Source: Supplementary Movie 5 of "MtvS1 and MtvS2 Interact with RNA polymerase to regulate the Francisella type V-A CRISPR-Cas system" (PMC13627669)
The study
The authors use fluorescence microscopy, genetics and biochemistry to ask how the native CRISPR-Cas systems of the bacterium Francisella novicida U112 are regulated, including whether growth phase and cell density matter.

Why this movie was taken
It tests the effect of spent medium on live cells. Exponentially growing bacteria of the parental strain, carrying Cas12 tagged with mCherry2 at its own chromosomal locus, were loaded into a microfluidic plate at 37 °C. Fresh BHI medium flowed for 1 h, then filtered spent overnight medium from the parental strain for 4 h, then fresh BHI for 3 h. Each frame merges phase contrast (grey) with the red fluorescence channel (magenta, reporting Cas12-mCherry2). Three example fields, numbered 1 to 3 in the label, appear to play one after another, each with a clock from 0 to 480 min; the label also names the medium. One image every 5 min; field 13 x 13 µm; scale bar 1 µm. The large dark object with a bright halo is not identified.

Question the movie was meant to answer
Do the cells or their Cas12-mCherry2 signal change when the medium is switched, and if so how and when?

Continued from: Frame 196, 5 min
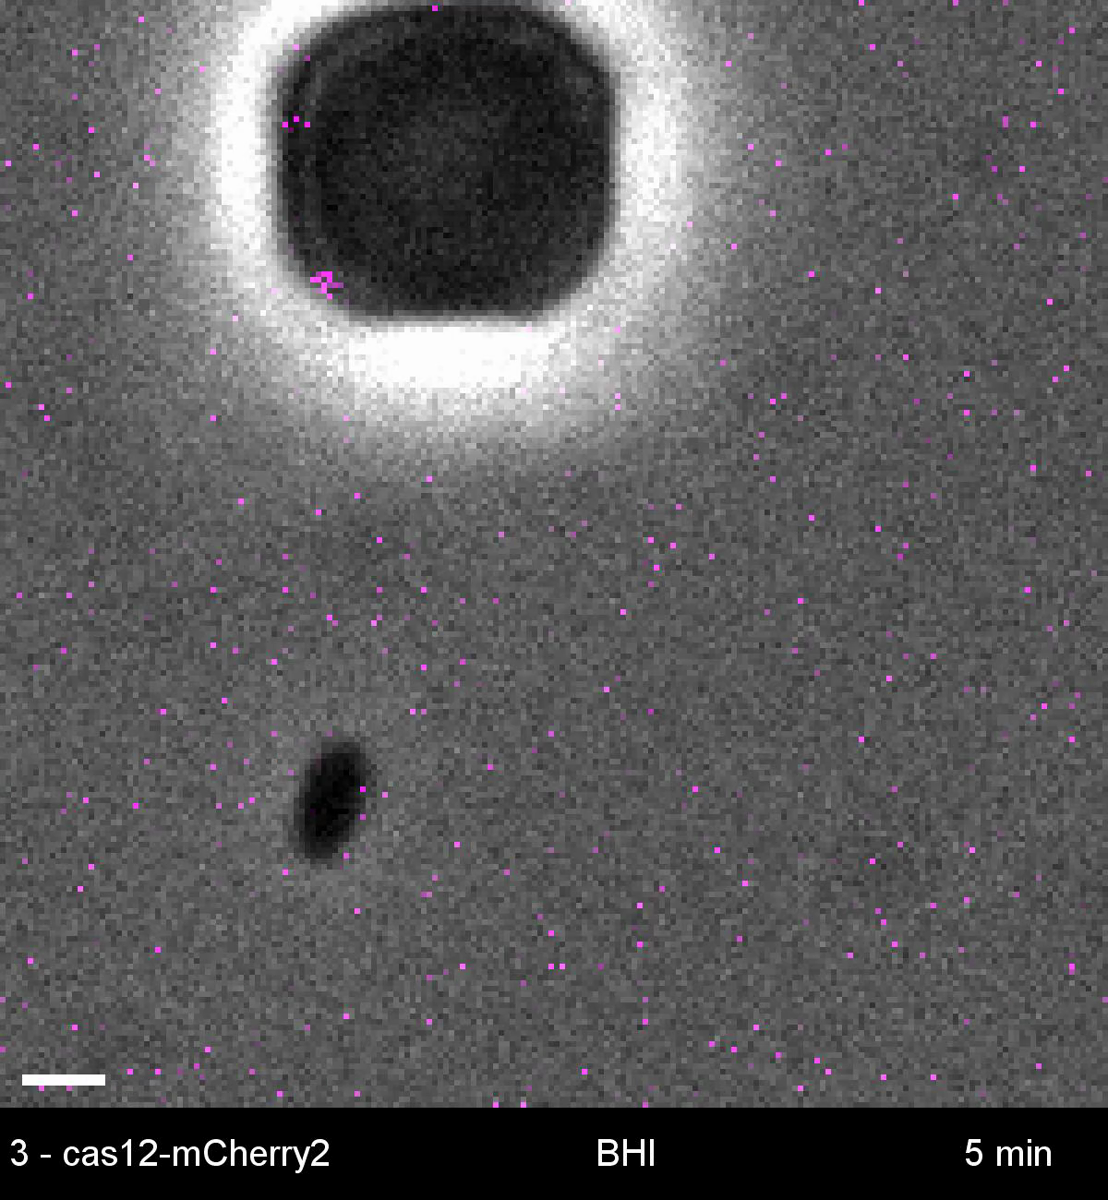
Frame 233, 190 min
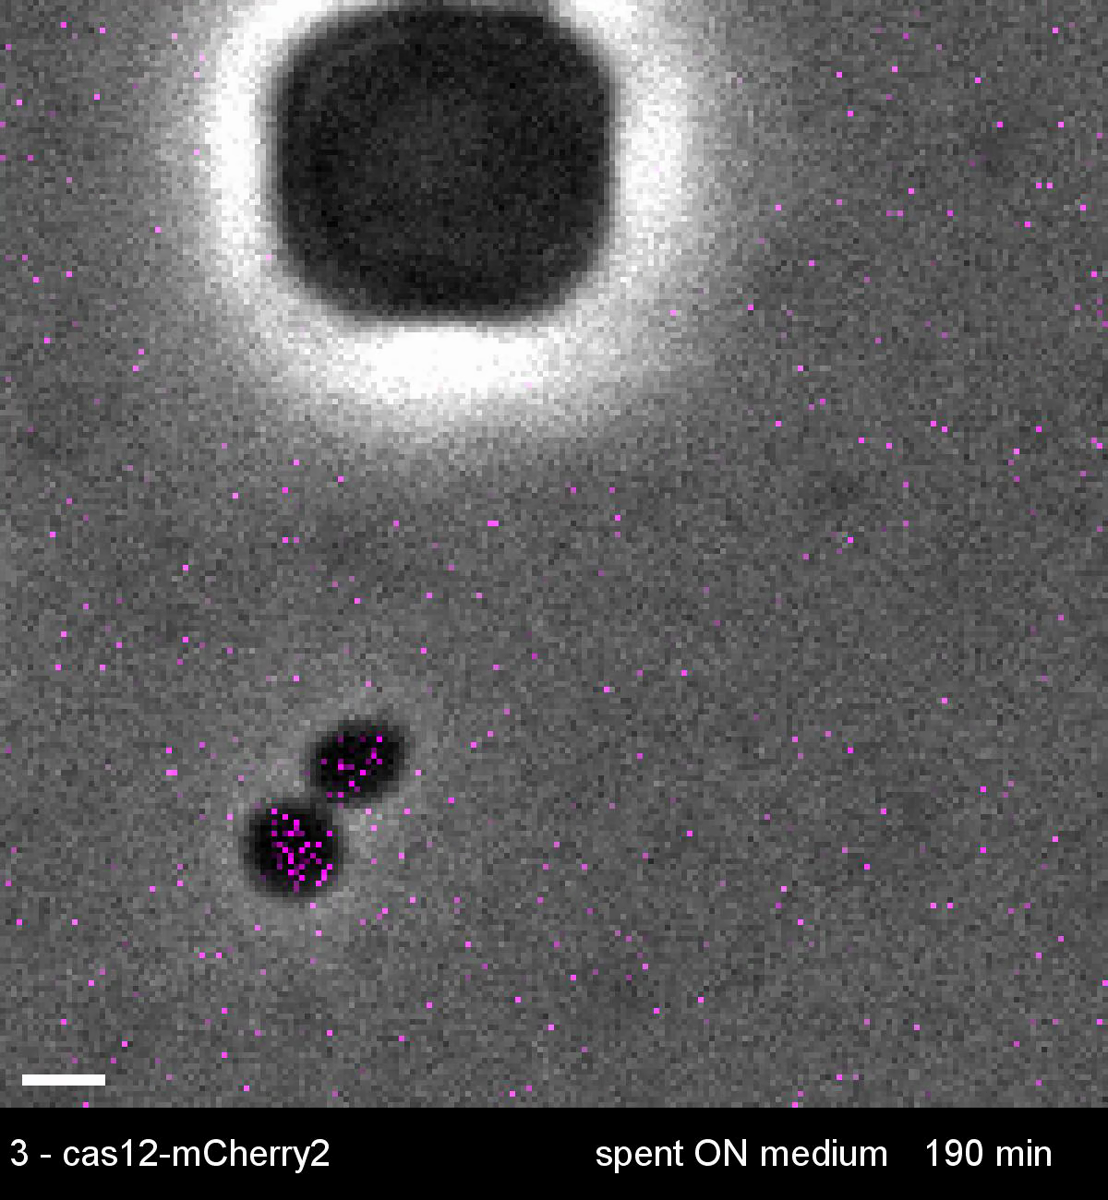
Spent medium again stops growth quickly, but here both sisters accumulate Cas12. In BHI the founder reaches about 2 µm with a faint waist by 35 min, so its apparent shortening at 5 min was probably tilt or focus. By 65 min it has become two joined rods of about 1.5 µm each, bent at the division site. By 75 min both have shortened to about 1.3 µm and widened by 15–20%, as in field 2, and their combined area rises little afterwards, with no further division. The lower becomes a sphere about 1.1 µm across by 150–160 min, while the upper stays a short oval, probably as wall-shape control fails.

Cas12-mCherry2 clusters clearly in the lower cell by 120 min, while it is still oval, and is densest around 160 min. The upper sister follows by about 130 min and more weakly, above the surrounding specks. Neither rises further by 190 min, so synthesis may be slowing. Rounded cells are thicker, which could boost signal per pixel, but field 2's dim round cell argues against thickness alone. The paired response supports the view that siblings differ in degree, and that the display threshold makes contrasts look all-or-none.

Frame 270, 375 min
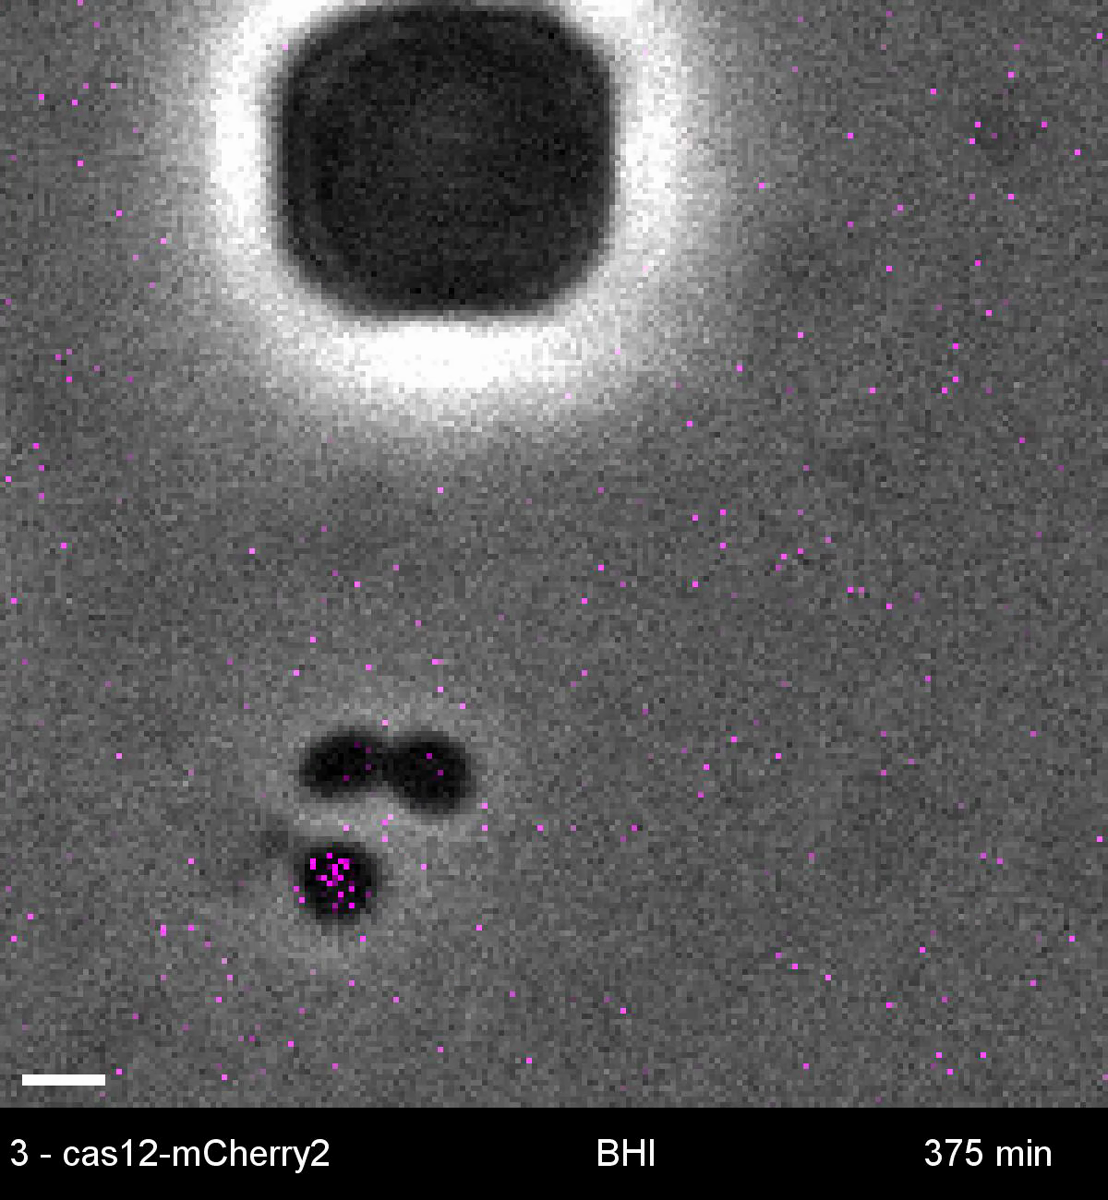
Returning fresh BHI separates the siblings: the upper restarts growth and division while its Cas12 thins, and the lower suddenly shrinks but keeps its Cas12, now more concentrated. Both remain arrested through 300 min, and Cas12-mCherry2 drifts down slightly in each after about 200 min, so accumulation has ended. After the switch, the upper cell is visibly a rod by 330 min and has two lobes, just over 2 µm in total, by 375 min, with only a few pixels left.

Between 305 and 325 min the lower cell pulls away from faint grey material at its former position and loses about 30% of its area, narrowing from roughly 1.2 to 0.95 µm. It stays sharply phase-dark, and its signal roughly doubles in density, so it did not spill its cytoplasm. It probably shed envelope or a bleb, or lost water, perhaps under osmotic change, though it could also be standing on end, hiding elongation.

The upper cell's signal thins roughly as its area grows, beside retention in the sister that does not visibly grow. Here dilution fits better than uniformly rapid Cas12 degradation, in contrast to the faster fall in field 2. Field 2's bright cells recovered promptly, so high Cas12 alone is an unlikely cause of this delay.

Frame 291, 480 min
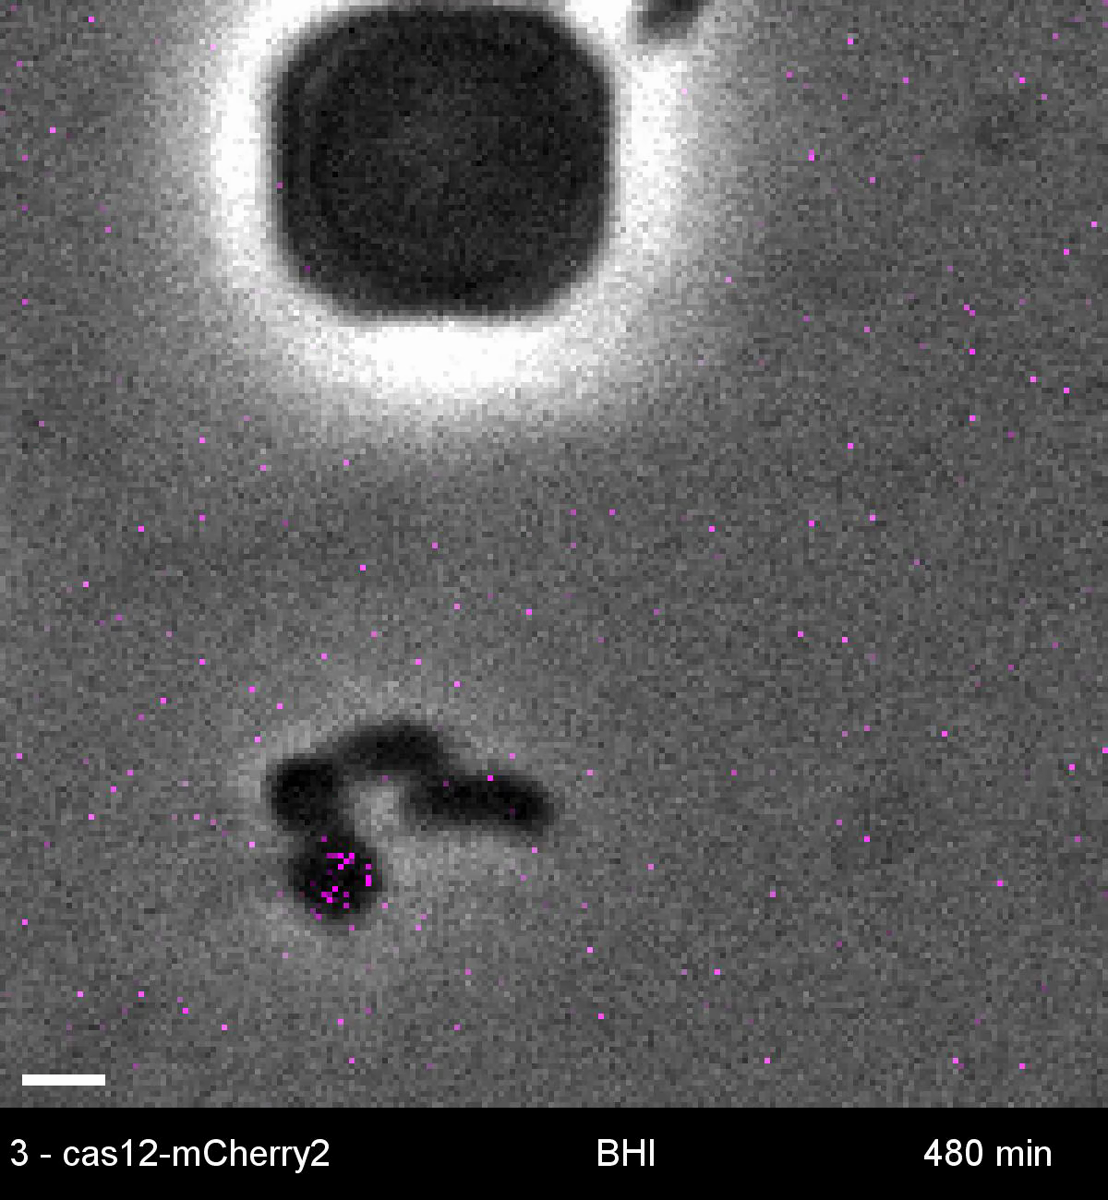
The growing sister's lineage keeps dividing in fresh BHI without regaining Cas12, while the round cell stays arrested and loses its Cas12 only slowly. The two lobes separate by 390 min and lengthen into rods by 410 min. By 425–430 min the left one has divided, and the right one has a blurred outer segment. That segment is gone at 435 min, just as a cell appears beside the large object, so a daughter probably detached into the flow and may have lodged there; a new arrival is also possible. The remaining cells keep elongating, and one swings against the round cell.

The round cell stays about 1 µm wide and phase-dark. After 180 min in BHI without visible daughters, hidden elongation on end looks less likely; dormancy or damage could explain the arrest, but viability is untested. Its Cas12-mCherry2 fluctuates, dipping at 460 min, and on average becomes sparser from about 375 to 480 min, though it stays well above background. With no growth to dilute it, this slow loss must come from degradation, bleaching or a small focus change. The loss is still much slower than in growing cells, which leaves dilution as an important route of Cas12 decline, although continued synthesis could offset some degradation here.

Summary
*Francisella novicida* shifts from rod-shaped growth to a mostly reversible arrest in spent medium, and most cells accumulate Cas12, unequally, as they arrest. In fresh BHI (0–60 min), all three fields' founders grow and divide, doubling in area in about 65–70 min, with Cas12-mCherry2 below the display threshold. In spent medium (60–300 min), the resulting eight cells stop dividing. In fields 2 and 3 they shorten by 15–25% and widen within about 10 min; field 1 keeps growing slightly until about 100 min, and one field 2 cell re-lengthens by 120 min. They become ovoid or spherical over the next hours, probably because nutrient limitation or stress disrupts wall-shape control. Cas12-mCherry2 appears at about 105–145 min in six of the eight, one of them weakly, and mostly levels off by about 165–235 min. New synthesis probably exceeds dilution as growth stops. After BHI returns, seven cells resume growth, visible by 315–345 min, and divide. Their lineages' Cas12 falls to near background by 480 min. In field 1 dilution among daughters accounts for most of this; in field 2 the fall is too fast for dilution alone. The eighth, in field 3, shrinks by about 30% in area soon after the switch, stays round and loses its signal only slowly.

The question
Yes, both the cells and their Cas12 signal change, and the movie answers this partly. The change in cell form and growth is clear in every field: compare field 1 at 0, 190 and 480 min, and field 2 at 65, 75, 235 and 480 min. The shape response comes within minutes, whereas Cas12 becomes visible 45–85 min after the switch. The Cas12 rise is convincing in some cells, because pixels cluster inside them above the scattered background (field 2 at 235 min; field 3 at 160 min), and it reverses in those that regrow. How many cells respond, and how strongly, is uncertain: there are only eight, the display is thresholded and background varies. In companion movies of the study, cells kept in flowing BHI go on dividing with little signal until crowded, so time in the chamber alone does not cause the response. An mtvS1 mutant carrying the same tag also rounds in spent medium but shows no signal, so rounding does not require the Cas12 rise and stress autofluorescence is less likely, though its display background is emptier. Without depleted or chemically matched medium, this movie cannot separate density signalling from starvation or chemical stress.

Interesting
First, rods shorten within minutes, become spheres without obvious lysis, then rebuild rods, in one case through a three-armed form. This could be regulated wall remodelling or osmotic change; the shape change is certain, its cause is not. Label new peptidoglycan with fluorescent D-amino acids, image faster across the switch, and repeat with osmolarity- or nutrient-adjusted spent medium.

Second, sisters sharing one medium differ in Cas12, most clearly in field 2. Rod-shaped cells can brighten and spheres can stay dim, so rounding alone does not explain it. Variable expression is plausible, with moderate confidence given the threshold. Quantify raw intensity in many sibling pairs alongside a constitutive second-colour reporter.

Third, Cas12 declines at different rates. Field 1's lineage keeps its summed signal while it grows, field 2's bright cells lose theirs faster than they enlarge, and field 3's round cell fades only slowly over 180 min of BHI, after shrinking without spilling its Cas12. Dilution matters, but regulated loss may add to it in some cells; with so few cells, confidence is low. Add a viability dye, block translation and track raw signal, and image longer to see whether such round cells regrow.

